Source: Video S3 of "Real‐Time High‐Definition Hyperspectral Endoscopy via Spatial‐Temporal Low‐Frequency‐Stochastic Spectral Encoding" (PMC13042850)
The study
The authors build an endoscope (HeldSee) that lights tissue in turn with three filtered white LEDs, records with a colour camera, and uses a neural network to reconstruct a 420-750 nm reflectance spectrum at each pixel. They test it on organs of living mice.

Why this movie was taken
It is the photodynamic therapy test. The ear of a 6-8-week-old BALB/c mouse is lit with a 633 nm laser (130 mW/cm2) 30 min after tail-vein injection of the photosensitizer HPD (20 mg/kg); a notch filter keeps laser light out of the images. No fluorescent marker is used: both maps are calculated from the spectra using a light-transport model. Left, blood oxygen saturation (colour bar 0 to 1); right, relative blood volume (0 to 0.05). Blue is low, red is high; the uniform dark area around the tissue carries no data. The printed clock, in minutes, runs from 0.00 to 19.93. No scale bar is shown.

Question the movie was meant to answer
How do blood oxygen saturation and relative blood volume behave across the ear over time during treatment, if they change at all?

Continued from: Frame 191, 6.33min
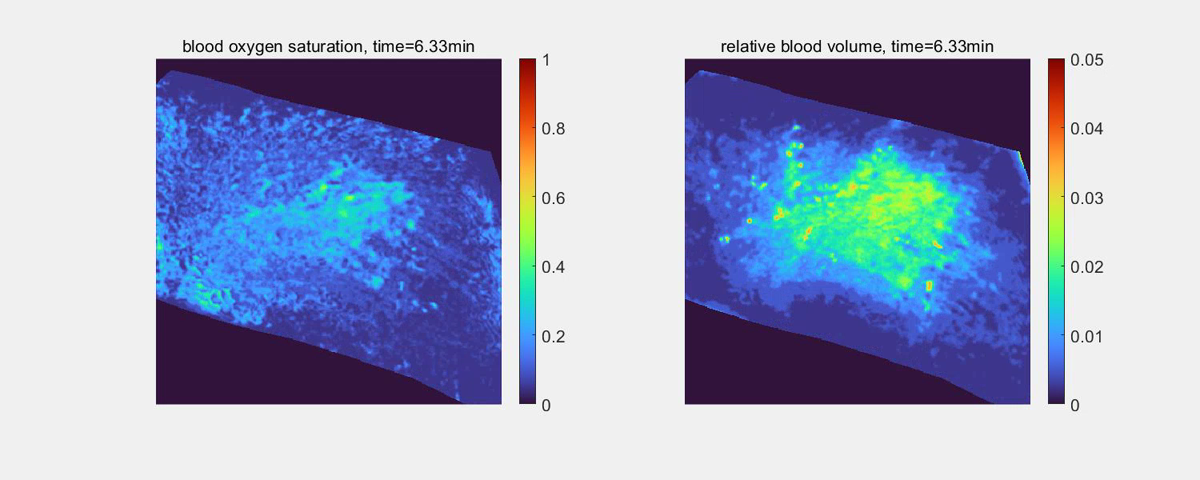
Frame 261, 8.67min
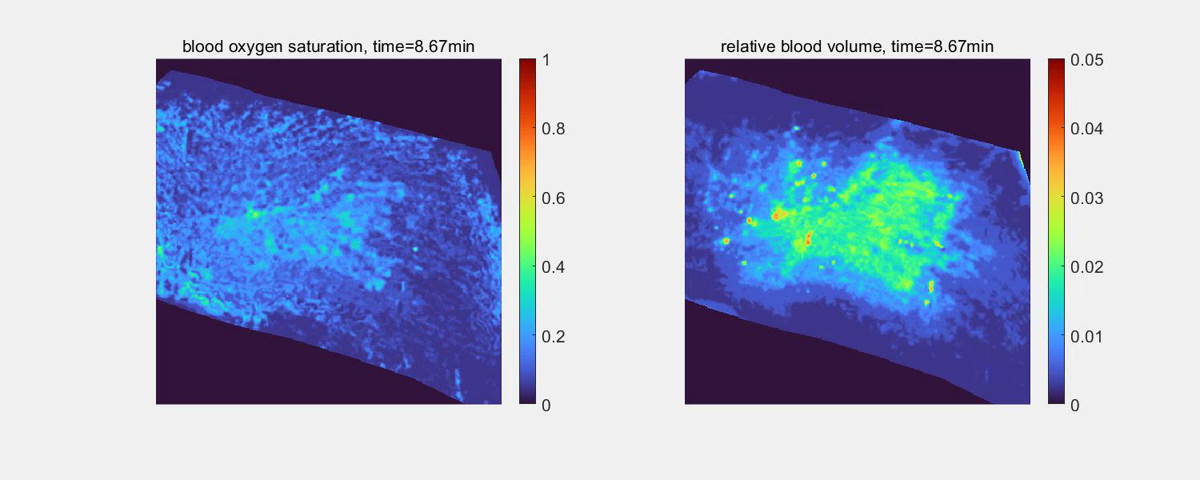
The ear's filled zone stops growing, and its oxygen and blood shift from the far end of the patch toward the left core. In the capillary bed beyond the oblique branch's tip, saturation falls from about 0.25 to 0.16 and blood volume from about 0.023 to 0.02. Nearer the left core, the link holds at about 0.2 saturation and 0.0185 blood volume, while the core itself refills slightly, from about 0.014 to 0.017. The side of the patch next to the right trunk's thick segment also gains a little blood. The loss is therefore local rather than a failure of the whole patch.

If weaker HPD photochemistry alone had caused the bed's earlier rise, its saturation should not fall again, so that explanation weakens. Inflow to the bed is probably falling, or being diverted, while tissue respiration and remaining photochemistry draw on its oxygen. A fitting drift across the field could also contribute. Most of the patch keeps its outline, which fits slow-moving blood in congested vessels, or leaked blood.

Beside the left core, a few fixed spots intensify to about 0.035-0.04 while the surrounding blood changes much less. Local red-cell packing or tiny haemorrhages are therefore somewhat more plausible, but fitting error is still possible.

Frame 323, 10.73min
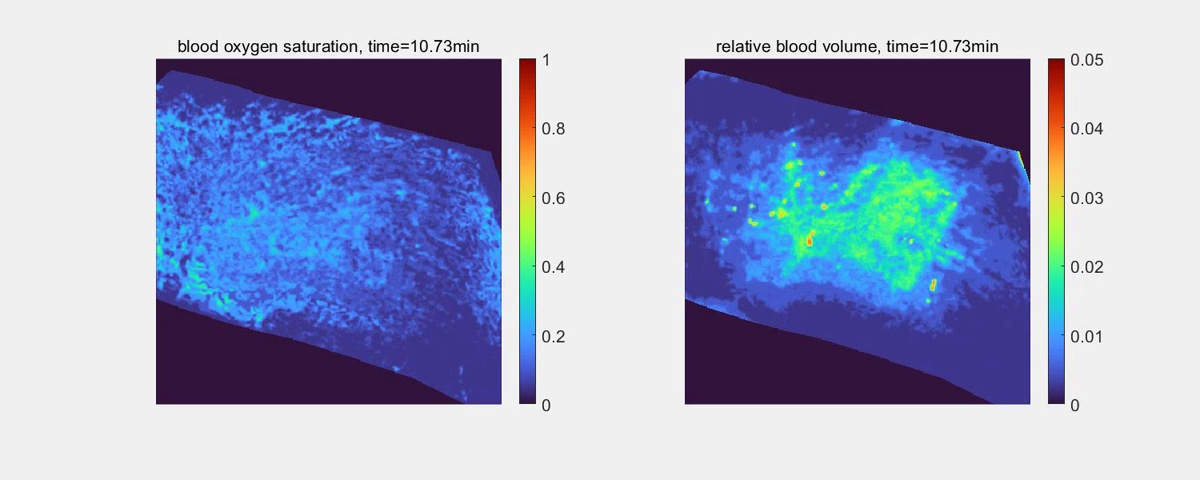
The ear's congested patch mostly stands still. The capillary bed holds about 0.02 blood volume at 0.15-0.17 saturation, and its link to the left core about 0.0185 at 0.2. The easing seen earlier was therefore not the start of steady drainage. This plateau suits stagnant or leaked blood, or inflow just matching oxygen use. The upper left trunk regains some blood meanwhile, from about 0.015 to 0.018, with little change in oxygen.

From about 10.5 min both maps dip together: the patch's edge retreats at 10.57-10.63 min, recovers by 10.67 min and retreats again at 10.73 min, when the bed reads about 0.13 saturation and the link about 0.017 blood volume. Vessels could not plausibly empty and refill across the whole patch within seconds, so these dips are more likely measurement shifts, perhaps from slight movement, than failing inflow.

One intense spot beside the left core weakens while its neighbour persists, which makes a lasting haemorrhage less likely at the first.

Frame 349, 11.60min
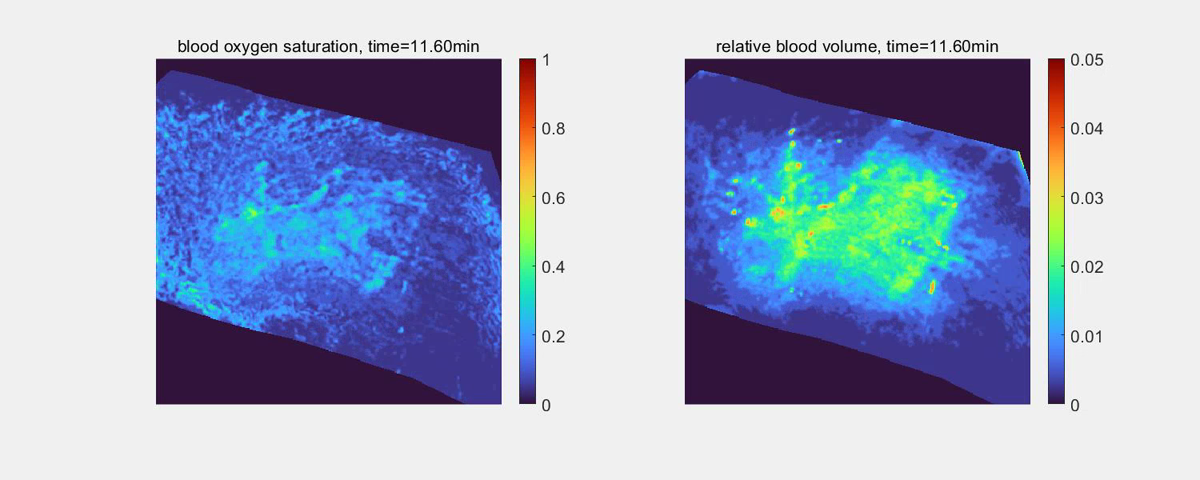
The ear's congested patch is back at its former level within two seconds, confirming that the dip at 10.73 min was a measurement shift rather than real emptying. Blood volume in the link between left core and capillary bed returns from about 0.017 to 0.0185-0.019 at once, and the bed's saturation from about 0.13 to 0.16.

Beyond that, the patch gains a little more. By 11.60 min the link holds nearly 0.02 and the left core has risen from about 0.016 before the dip to 0.018, while the patch's edge spreads outward. The bed's saturation wavers between about 0.16 and 0.2. Faint strands with slightly higher saturation, about 0.25-0.3, follow the left trunk, the oblique branch and the part of the right trunk's course that borders the patch, and the same lines show as blood-rich traces. Because oxygen and blood are both slightly higher along vessels, some flow is probably returning through them, rather than leaked blood simply sitting in the tissue. Less photochemical oxygen use could add to this, and fitting drift remains possible.

The intense spot that had weakened beside the left core strengthens again while its neighbour shrinks at the end, further weakening the case for fixed haemorrhages.

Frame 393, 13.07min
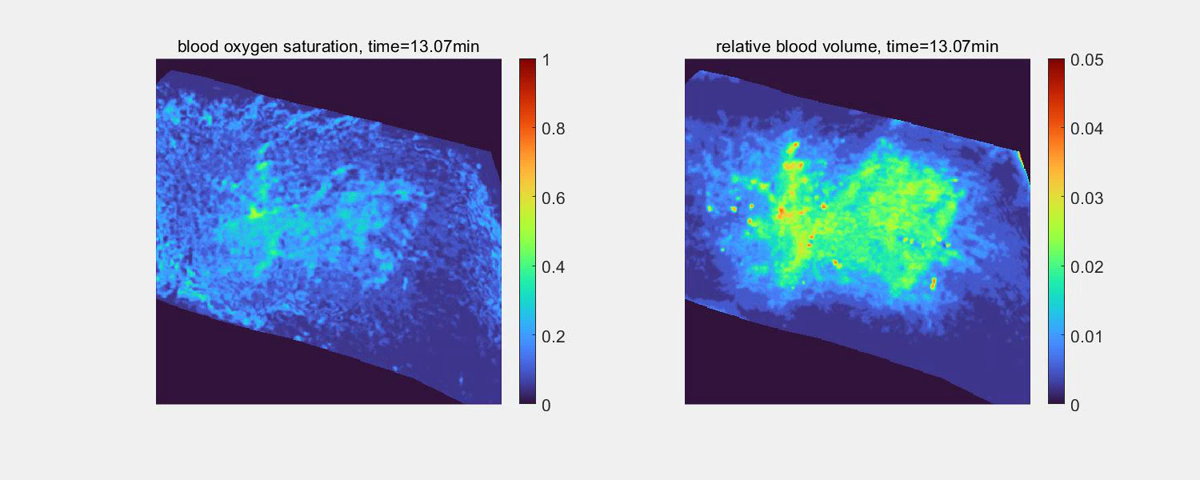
The left trunk is refilling while the rest of the congested patch gains only slightly. From about 12.3 min the upper trunk, on the side away from the right trunk's thick end, broadens and becomes more continuous, and blood volume along it rises from roughly 0.021 to 0.025. The capillary bed beyond the oblique branch holds near 0.021.

Saturation along the same stretch climbs over the same period, from about 0.19 to 0.27, with its best points near 0.35, and one point where the trunk meets the core reaches about 0.5-0.6. Oxygen and blood rising together along a vessel supports some returning inflow, perhaps as constriction eases or a blockage partly clears. A brief jump in both maps at 12.80 min lasts a single time step and is probably measurement. The oblique branch's oxygenated strand strengthens to about 0.33 and falls back to 0.28, so flow there is less certain. Most of the patch's blood may still be slow-moving or leaked.

Many intense spots around the left trunk appear, vanish or change shape within seconds, favouring fitting error over haemorrhage, although a few persist.

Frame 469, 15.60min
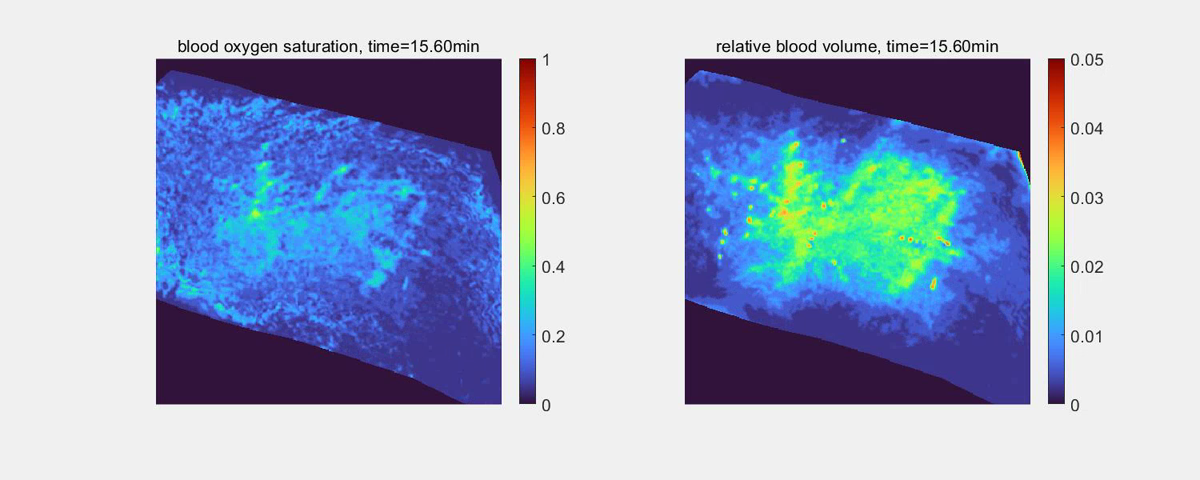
The ear keeps a partial return of oxygenated blood rather than recovering fully. The upper left trunk holds about 0.27-0.29 saturation, with its best points near 0.35, and about 0.025 blood volume for the whole interval, so the gain is lasting, though modest. A short strand near the oblique branch's tip also strengthens, from about 0.28 to 0.34, so some flow is probably returning there too.

The blood-rich strand along the part of the right trunk's former course that borders the patch rises from about 0.021 to 0.023, with saturation around 0.2-0.27, slightly above the tissue beside it. That trunk may therefore be partly refilling as well, but only where it meets the patch.

Blood volume in the capillary bed stays near 0.022. Where both maps stay high along vessels, some inflow is probably getting through; HPD bleaching could help by sparing oxygen. Most of the patch still sits near 0.2-0.25 saturation, consistent with slow or leaked blood.

The point where the left trunk meets its core climbs to about 0.65 saturation at 13.67 min, then falls back to about 0.55 by 15.60 min. It overlies an intense volume spot, so it may be a local inflow point, but fitting error remains possible.

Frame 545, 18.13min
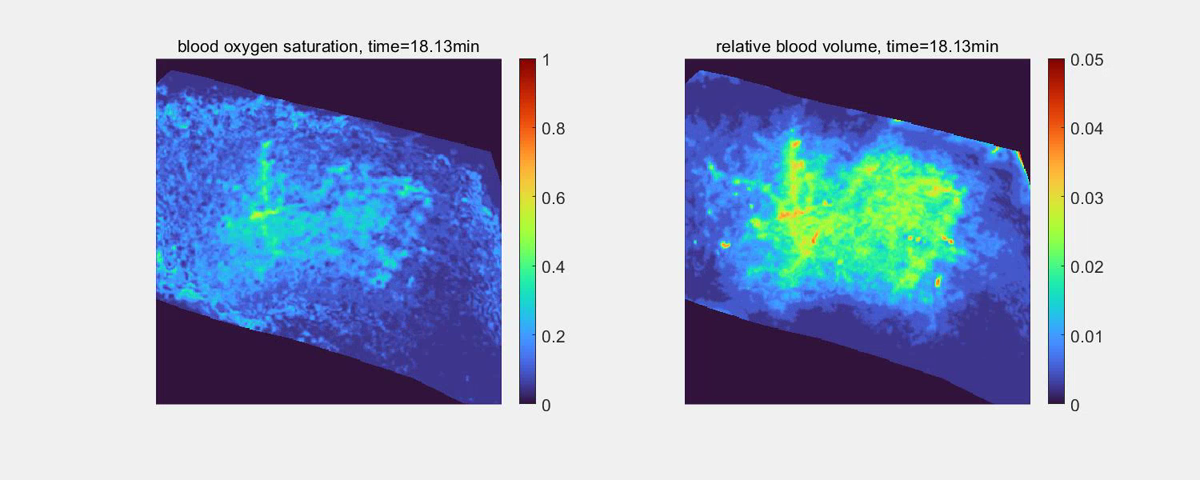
The left trunk holds on to its partial return of oxygenated blood, with its upper stretch rising slightly to about 0.34 saturation, and a short segment crossing it now fills as well. Blood volume there reaches about 0.036, and from about 16.4 min it joins into a continuous bar. The matching saturation, little more than a point at 15.60 min, stretches along the same segment at about 0.5-0.6 from about 16.8 min to 18.13 min. A vessel-shaped gain in both maps makes local inflow more likely than an isolated fitting error, although both maps come from the same spectra and could share an error.

The oblique branch does not follow: the oxygenated strand near its tip reaches about 0.38 at 17.1 min, then fades to about 0.32 by 18.13 min, so returning flow there is probably weak or intermittent. The congested patch around it stays near 0.02-0.022 blood volume and mostly 0.2-0.25 saturation, consistent with slow-moving or leaked blood. The right trunk shows only as a blood-rich strand where it borders the patch, at about 0.023 blood volume and 0.25 saturation. The thick end of the right trunk and the corresponding end of the left trunk stay nearly empty, so any reperfusion remains local.

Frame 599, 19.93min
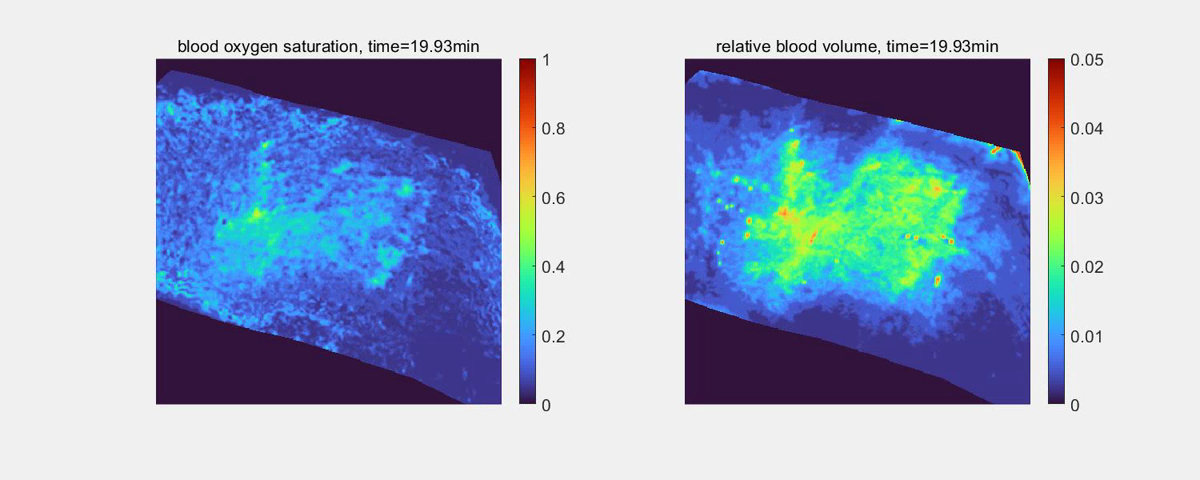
The ear keeps most of its partial recovery to the end, unevenly along the left trunk. The core and its lower stretch gain slightly, from about 0.27 to 0.29 saturation and 0.018 to 0.0205 blood volume, while the upper trunk eases from about 0.34 to 0.3 and drops to about 0.27 only in the final seconds. The crossing bar varies in length and ends as a spot, with saturation still about 0.55, so any extra inflow along it was brief, or the fit wavered.

A fine branch on the side away from the right trunk breaks into beads from about 19.0 min. Patchy constriction or separated columns of stalled red cells could do this, but fitting error remains possible.

The congested patch still holds about 0.02-0.022 blood volume at about 0.2-0.25 saturation, consistent with slow or leaked blood. Brief dips in both maps, as at 19.73 min, reverse within two seconds and are probably measurement. Overall, oxygen fell within seconds and blood volume more gradually; blood later partly returned, but saturation stayed well below its starting 0.7-0.85. Without an unlit or drug-free control, this movie alone cannot assign those changes to PDT.

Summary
The mouse ear is fed by branching vessels, and its saturation reflects arterial delivery against oxygen use by tissue and, probably, excited HPD. At 0.00 min trunks carried blood at about 0.9 saturation, with 0.7-0.85 between them and blood volume near 0.035-0.04, close to an apparent model ceiling. Oxygen fell within four seconds. By 1.07 min the oxygenated zone had shrunk to the left core and a right-trunk remnant; by 2.40 min saturation was below 0.3 almost everywhere. Blood volume fell more gradually, as expected if vessels narrowed or filled less, but the capillary bed between the oblique branch's tip and the right trunk's continuation kept about 0.018. From about 2.5 to 5.1 min blood returned as a broad patch spreading from this bed, with a small rise in oxygen (to about 0.28), suggesting congestion or leakage more than reopened arteries. By 8.67 min that bed had lost most of its oxygen gain. From about 12.3 min the upper left trunk refilled and partly reoxygenated, to about 0.3, with one point at 0.5-0.65, and most of this lasted to 19.93 min. The right trunk returned only as a faint strand along the patch; the thick end of the right trunk and the corresponding end of the left trunk stayed nearly empty.

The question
Partly answered. Both quantities change, differently in time and place. Saturation falls across the ear within seconds and is low nearly everywhere by 2.40 min (compare 0.00, 1.07 and 2.40 min). Across initially perfused tissue, its median goes from about 0.7 to 0.1 and stays near 0.1; later recovery is local, mainly along the upper left trunk, and incomplete at 19.93 min. Blood volume falls more slowly, then partly recovers in a central patch (2.40 versus 6.33 and 11.60 min). Tissue holding more than 0.015 falls from nearly all to about 8% at 2.40 min and returns to about a third by the end, while the margin and the trunks' ends stay blood-poor. The broad course is clear. The cause is not: there is one ear and no light-only or drug-free control, saturation is unreliable where blood is scarce, and both maps share fitting errors and abrupt shifts, such as the dips around 10.6-10.7 min.

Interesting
First, oxygen falls before most of the blood leaves. Photochemical consumption could outrun delivery before vessels close; in mouse tumours lit after Photofrin, oxygen fell within the first minute and recovered when light stopped [PMC2150183]. I am fairly confident of the order, less of the cause, because the first drop may include an illumination shift and a volume ceiling may hide early blood loss. Pulsing the laser, with light-only and drug-only ears and an oxygen probe, would test it: consumption predicts rapid recovery in each dark interval.

Second, blood returns without matching oxygen (11.60 and 19.93 min). This could be congested, slow-moving blood or red cells leaked through damaged endothelium. I am confident of the mismatch, unsure of the mechanism. Laser speckle imaging would show flow, labelled dextran leakage, and histology extravasated cells.

Third, blood returns first in the capillary bed between the two trunks' branches, and neither trunk's end refills in the maps. Backflow through veins or connections from vessels outside the lit area, leakage, or uneven light dose could explain this; my confidence is low with one ear. During another vascular PDT of mouse-ear tumours, draining veins did reverse their flow [PMC2858664]. Mapping the laser dose, identifying arteries and veins beforehand, and tracking flow direction and labelled platelets in several ears would separate these.

